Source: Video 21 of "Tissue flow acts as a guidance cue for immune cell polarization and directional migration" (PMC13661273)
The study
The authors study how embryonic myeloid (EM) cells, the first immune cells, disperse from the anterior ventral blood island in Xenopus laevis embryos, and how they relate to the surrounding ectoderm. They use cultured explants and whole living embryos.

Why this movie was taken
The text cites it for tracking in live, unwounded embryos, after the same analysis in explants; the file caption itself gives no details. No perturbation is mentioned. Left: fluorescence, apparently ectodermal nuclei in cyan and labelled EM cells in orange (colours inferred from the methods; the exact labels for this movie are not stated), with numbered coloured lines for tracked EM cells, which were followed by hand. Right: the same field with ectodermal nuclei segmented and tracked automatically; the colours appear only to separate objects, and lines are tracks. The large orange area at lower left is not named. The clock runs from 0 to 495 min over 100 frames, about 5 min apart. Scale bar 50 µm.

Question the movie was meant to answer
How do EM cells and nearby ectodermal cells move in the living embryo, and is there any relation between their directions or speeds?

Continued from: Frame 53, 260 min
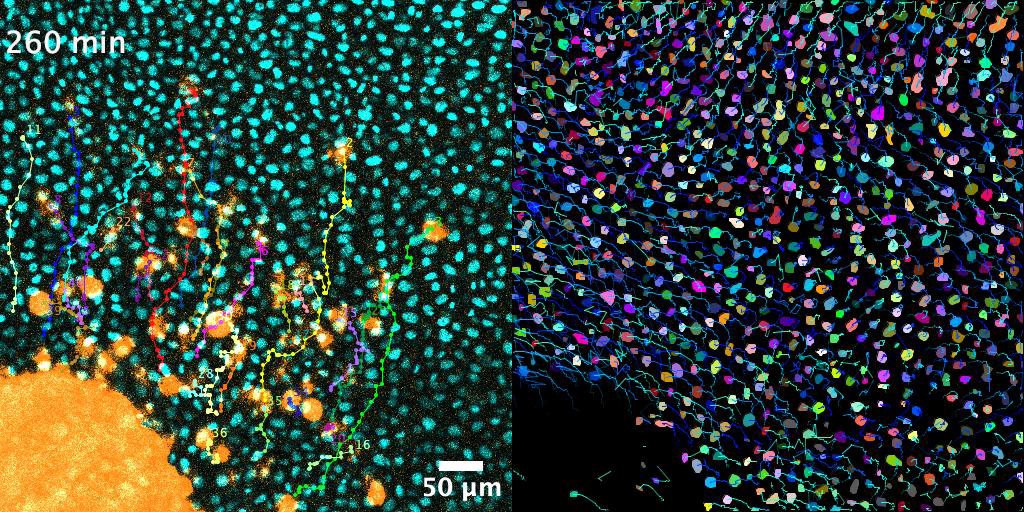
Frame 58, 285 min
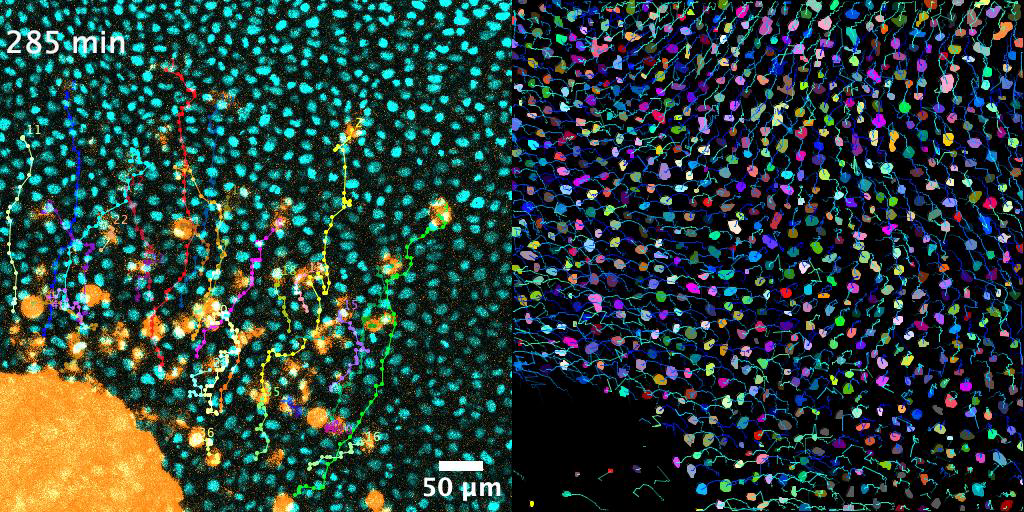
Several waiting EM cells near the source switch towards a spread, motile-looking form at about the same time. Cell 30, or the overlapping pair there, and rounded cells beside the mass stay bright and smooth until 275 min, then become ragged clusters by 280 min. They are probably flattening and building protrusions. A local focus shift is possible, but other rounded cells, including cell 39, stay sharp. Cell 22 rounds up by 265–270 min, then turns ragged again from 280 min with little advance, so the switch is reversible.

The ectoderm near the source moves mainly sideways, by about 7 µm, with the mass's flank margin drawing back about 10–14 µm the same way. The far-flank and distal sheet moves about 5–10 µm back toward the source. Over it the leaders still head outward: cell 2 waits until 275 min and then gains about 25 µm, the green-tracked cell about 15 µm, and the magenta cell 35 µm outward and toward the flank. The red leader bends to the other side late. Neighbouring EM cells thus choose their own headings, mostly opposed to the sheet's.

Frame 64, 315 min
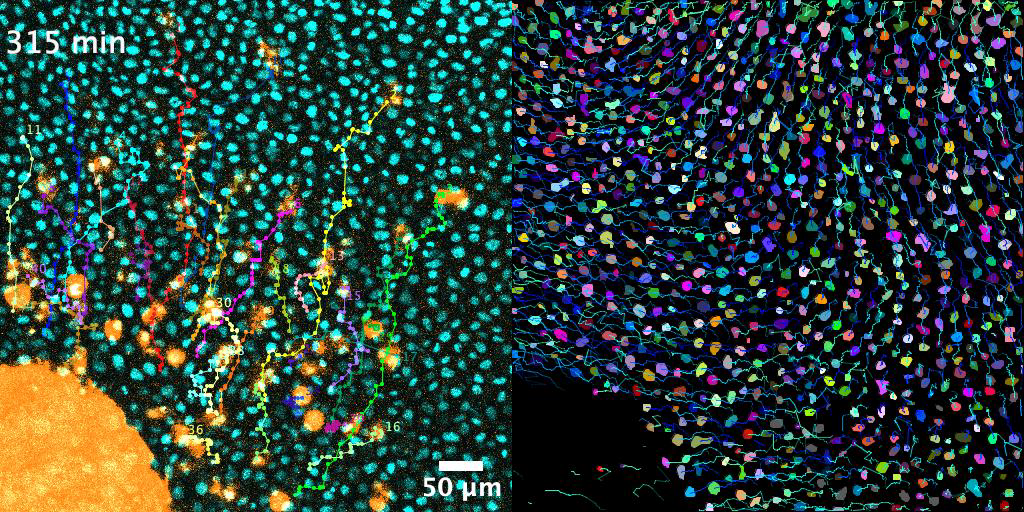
The leading EM cells resume crawling directly against the ectoderm around them. Cell 2 waits until about 290 min, then moves roughly 55 µm outward and obliquely toward the flank, over nuclei that shift about 6 µm back toward the source. The red leader gains about 60 µm, nearly straight outward, also over rearward-moving nuclei. The green-tracked cell rounds up by 295–300 min, then stretches flankward, and the magenta cell mostly pauses. Near the source, the sheet, the mass's flank margin and several rounded cells shift about 8–14 µm sideways, away from the flank. Shared drift therefore cannot carry the leaders, and would if anything set them back. Cell 22's track jumps about 50 µm outward in 5 min, perhaps a rapid dash but possibly a switch to another cell.

Shape changes run both ways: a smooth round cell lying over the red track becomes ragged after 290 min, while ragged clusters near the mass resolve into rounded cells by 300 min. This strengthens the idea of a reversible waiting state. One tracked cell even backs up about 25 µm to the mass's margin, so dispersal is biased outward but not strictly one-way.

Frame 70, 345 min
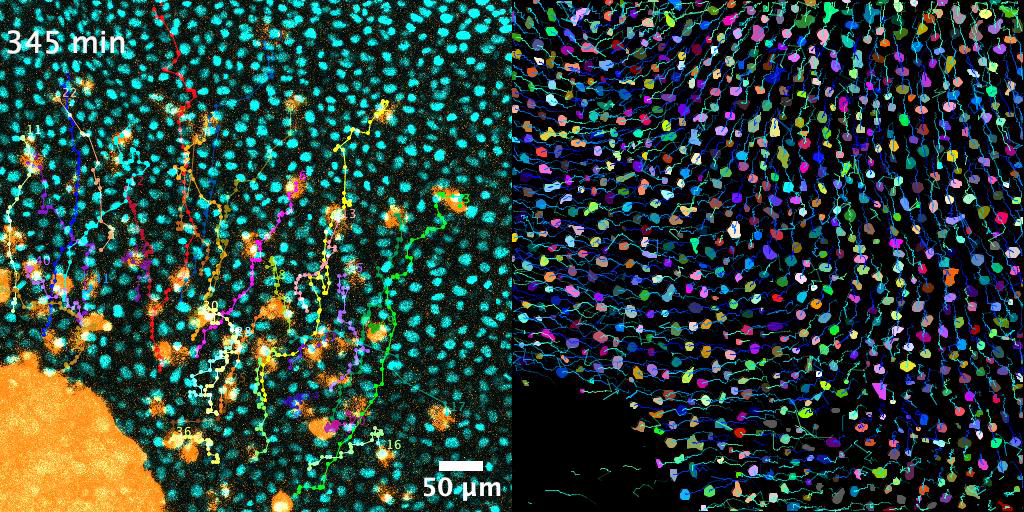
EM cells are exploring in several directions, and one takes the same rearward and flankward heading as the sheet but far faster. A cell near the flank waits until about 330 min, then moves some 70–80 µm from its start, while the nuclei around it shift about 3 µm flankward and 6 µm rearward in the whole interval. Carriage cannot supply that distance, so it is probably crawling, though the sheet could bias its direction. Most others oppose the sheet: cell 13 advances about 50–60 µm outward, and the magenta cell gains about 20–25 µm early, then pauses. The red leader crosses the field's outer edge by about 335 min.

Cell 2 slips back about 15–20 µm by roughly 325 min and waits. Up to half of this may be carriage, since nuclei around it move about 8 µm rearward. The green-tracked cell rounds up by 325 min, then stretches again without net gain, holding its place over a sheet that drifts back about 10 µm beneath it.

Cell 22's track again makes large outward steps between still periods. Repeated dashes fit, although 5-min sampling leaves track switching possible.

Near the mass, a rounded cell beside the red track grows ragged from about 335 min and another elongates sideways by 345 min, so waiting cells probably still switch to crawling individually.

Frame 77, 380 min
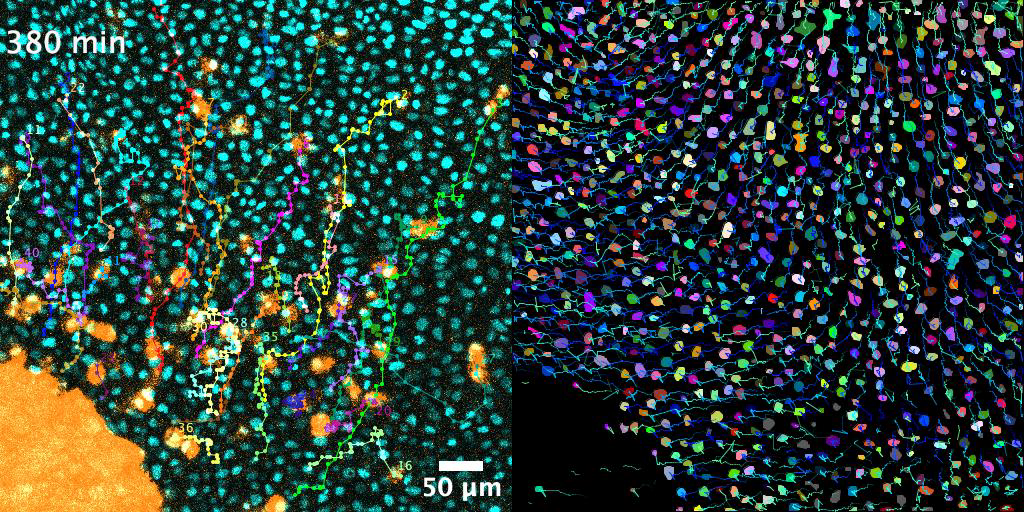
The green-tracked EM cell makes the longest run so far, after earlier stretching brought it no net gain. From about 350 min it moves outward and flankward in bursts, pausing near 370–375 min and covering roughly 110 µm net by 380 min. The ectoderm beneath it drifts about 7 µm flankward and 6 µm rearward, so the sheet can neither carry it nor account for its outward heading. It has probably stabilized one front long enough to move persistently.

The whole field, sheet and EM cells alike, jerks about 5 µm back at 365 min and largely recovers by 370 min. This is probably a twitch or shift of the living embryo, and it is too small and brief to explain the runs.

Another cell appears to leave the mass itself: a bulge forms at the smooth margin by 350 min and becomes a separate ragged cell by about 375 min. This strengthens the idea that the mass is a source, although a cell emerging from beneath would look similar. The margin itself draws back, widening the gap.

Headings still vary: a flank cell gains about 70 µm outward, while cell 16 moves some 25–30 µm rearward and flankward. Cell 2 fades, perhaps by thinning or leaving focus.

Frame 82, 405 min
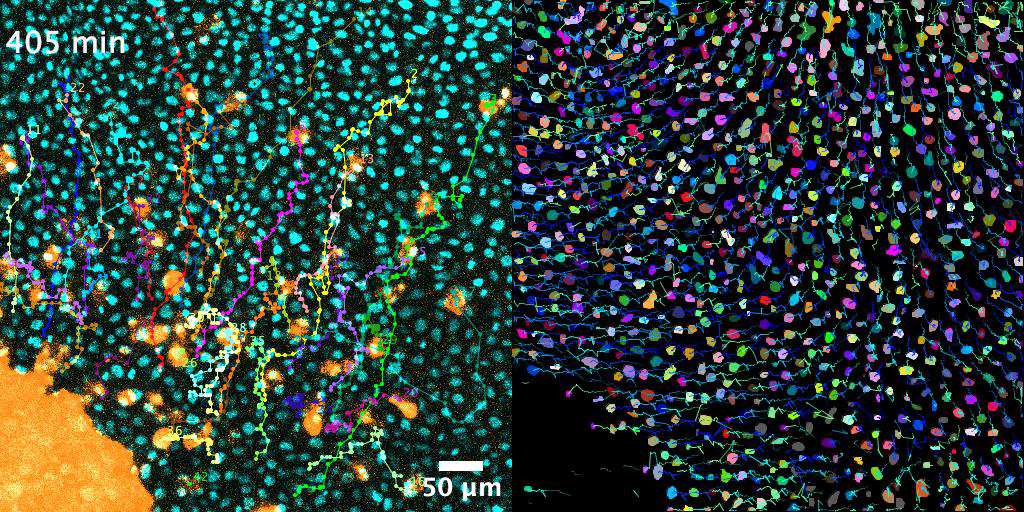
Far-flank EM cells show both halves of the crawling cycle, again largely independently of the sheet. An isolated, elongated cell near the flank moves about 75 µm outward within 10 min, becoming lobed and then a long, curved process, then gathers into a compact body by 395 min and stays there. The green-tracked cell's long run ends: its front draws in by 385 min and it holds position, so the front proposed earlier was only transiently stable. The cell behind it gains roughly 25 µm outward.

Near the source, the mass's flank margin and cell 36 slip about 10–15 µm sideways, consistent with continued shared drift. Cell 20 moves roughly 35 µm the opposite way, mostly by 390 min, then stretches along that line, so it is probably steering itself against the drift.

Switching also continues both ways. A smooth cell near the mass turns ragged and fades after 390 min, perhaps by flattening or leaving focus, while an elongated cell over the red track rounds up by 400 min.

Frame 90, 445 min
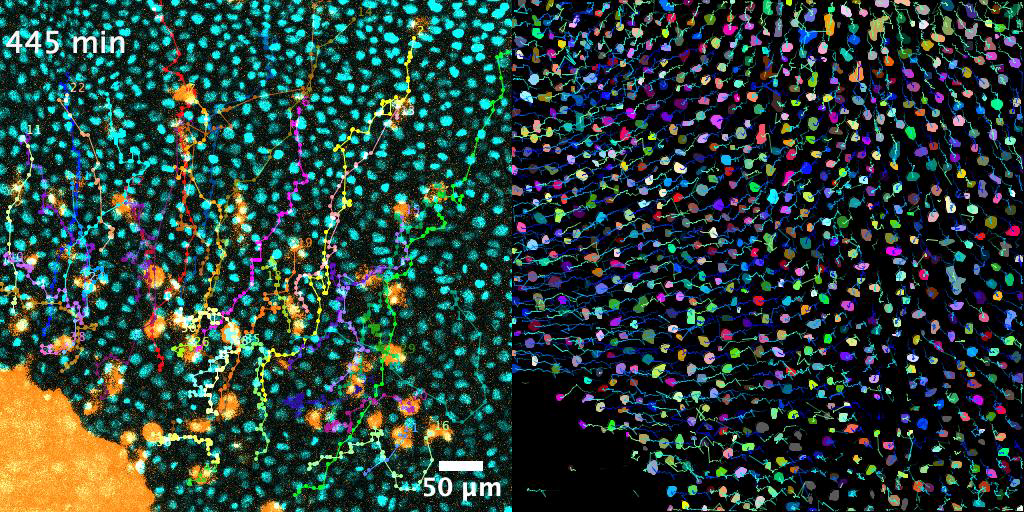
The front-most EM cells resume outward crawling against a sheet that creeps the other way, while waiting cells behind them are carried sideways. Cell 2, which had faded, shows again as a ragged cell and gains about 50 µm outward over nuclei that move about 6 µm rearward, so its earlier dimming was not departure. Cell 13 covers roughly 75 µm outward and flankward, mostly by 430 min, and the green-tracked cell ends its pause and reaches the field's edge. Cell 16 turns back outward by some 50 µm, showing again that a rearward excursion is reversible.

Near the source, cell 36 slips about 10 µm and a smooth rounded cell on the red track about 20 µm the same sideways way, away from the flank and without changing shape. Nearby nuclei move about 8–11 µm along this axis, so carriage or whole-embryo drift explains much of it. A second rounded cell close by does not slip sideways, so even waiting cells are not all carried alike. A ragged cluster touching the mass resolves into separate cells by about 425 min, including cell 38, as the margin draws back. Bright cells around cell 30 turn ragged from 420 min, probably spreading protrusions, although overlap obscures individual cells.

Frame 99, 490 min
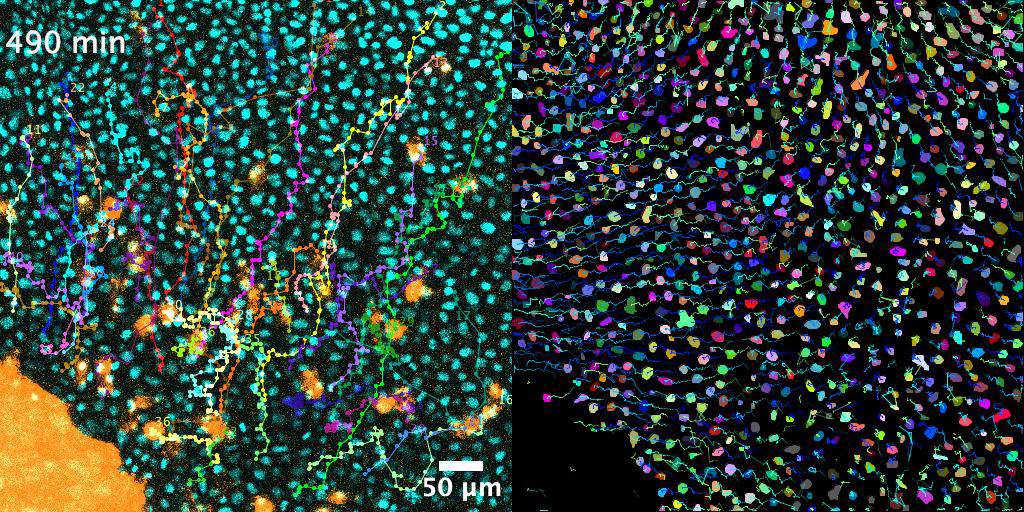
The EM cells end the movie as they have behaved throughout: individual bursts of crawling over an ectoderm that drifts smoothly. Cell 15 creeps at first, stretches outward at 465–470 min and gathers forward by 475 min, about 40 µm beyond its 465-min position, then stops. Cell 13 gains about 70–75 µm by 475 min before pausing. The magenta cell advances about 50 µm by 465 min, mostly after 455 min, and about 75 µm in all. Cell 2 leaves across the field's outer edge at about 470 min. Cell 16 crawls flankward, stretched at 460 min and compact near the leading end by 470 min. A blue-tracked cell follows a similar route, perhaps through shared guidance or a path opened ahead.

A rounded cell on the red track turns ragged around 475 min while its rounded neighbour slips less than about 10 µm sideways, supporting a waiting state left cell by cell. The mass's margin also draws back.

Ectodermal nuclei diverge sideways, by about 9–11 µm away from the flank near the source and 6 µm toward it on the far flank, with a further 3–7 µm rearward slip farther out and no bursts to match. Cells 2, 13, 15 and magenta therefore run outward against the sheet, whereas cell 16's flankward path shares its side. The sheet does not visibly set EM speed or timing, and any weak effect on heading needs motion relative to local nuclei.

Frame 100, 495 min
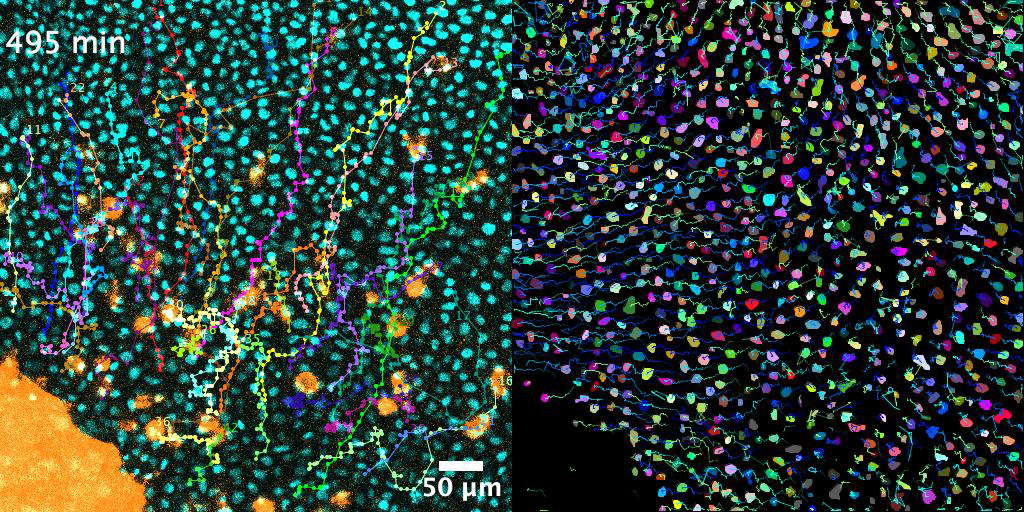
The EM cells near the flank switch between waiting and crawling in both directions within this last 5 min, while the ectoderm beside them scarcely moves. One ragged, elongated cell rounds up in place into a smooth body, a change faster than net travel, so it probably withdrew its adhesions and let cortical tension round it. Close by, another stays put at its rounded body but throws out a slender extension of about 30 µm obliquely outward, as expected of a new actin-driven front, although a neighbour sliding out from beneath could look similar.

The small cell beside rounded cell 29 appears to move about 25 µm outward while 29 stays still. Cell 16 gathers forward, and the blue-tracked cell behind it becomes compact, so the two separate more clearly.

Cells 13 and 15 keep pausing. With no matching jump in the sheet's tracks, these state changes are probably set cell by cell; any bias in heading from the ectoderm remains to be tested across all tracks.

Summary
EM cells disperse from a crowded region beside the large labelled mass, probably their source, by intermittent crawling near a continuous, drifting ectoderm. At 0 min all the clearly labelled cells lie close to the mass; by 495 min they are scattered across the field, and several tracks exceed 300 µm. The ectoderm drifts too, and its direction changes. Until about 140 min it moves mainly outward with the mass's margin. At 140–190 min it stalls beneath the leaders, and the distal sheet then begins to move back toward the source. From about 215 min the sheet near the source slips sideways with the mass's flank, while the distal and far-flank sheet moves mainly rearward.

By 40–65 min some EM cells outrun and turn more sharply than nearby nuclei. Leaders stretch forward, gather the rear, pause and choose a new heading, probably through competing actin-rich protrusions and adhesions. Dispersal is outward overall but reversible: cell 2 backs up around 140 min and then resumes, and the green-tracked cell covers about 110 µm at 345–380 min before stopping. Behind them, many rounded cells move little beyond the drift, and some turn ragged and motile at different times. Labelled cells also become more numerous, perhaps by release from the mass or entry into focus.

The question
Largely answered for direction in these leaders, and only partly for speed. Four leaders (cells 2 and 3, red and magenta) were compared with nuclei within about 60 µm over 55 successive intervals. The EM cells moved outward in nearly all: 22 of 23 before 190 min and 30 of 32 after. The sheet beneath them moved outward in 19 of 23 and then in only 3 of 32. The shared heading of the first hours is therefore lost when the sheet turns, and the leaders go on against it, as cell 2 does at 235–260 min (58 µm outward over nuclei moving 8 µm back). Carriage and strict alignment cannot explain this; a weak bias on single steps remains possible.

The leaders typically covered about 1.7 µm/min before 190 min and 0.9 after, against about 0.3 and 0.2 for nearby nuclei. Speeds in the two populations were only weakly related (rank correlation 0.2, p = 0.13), and EM bursts have no match in the ectoderm. If the sheet's motion is partly embryo rotation, the late EM advance relative to the tissue is larger still. Positions were approximate, intervals from one cell are not independent, and hand-picked cells may over-represent movers, so all tracks in several embryos should be compared after removing drift.

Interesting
EM cells switch reversibly between smooth, round and ragged, elongated forms (160, 285, 495 min). Roundness may be a low-adhesion waiting state. I am fairly confident of the shape switch, less of its cause, because focus and overlap interfere. Membrane and actin reporters in z-stacks, with myosin or integrin inhibition, would test it.

The ectodermal flow reverses its outward component across the distal and far-flank field between about 140 and 235 min, while neighbouring nuclei stay coordinated. It could be tissue stretching, growth or slow embryo rotation. I am confident of the reversal and unsure of its origin. Fiducial marks on deeper tissue, or subtracting rigid motion and measuring strain, would separate these.

EM cells leave one by one and end widely spaced, yet a blue-tracked cell follows cell 16's route (490 min). Contact repulsion could spread them, while shared matrix or an opened path could guide followers. Confidence is low. Collision analysis, ablation of leaders and matrix labelling would test both.

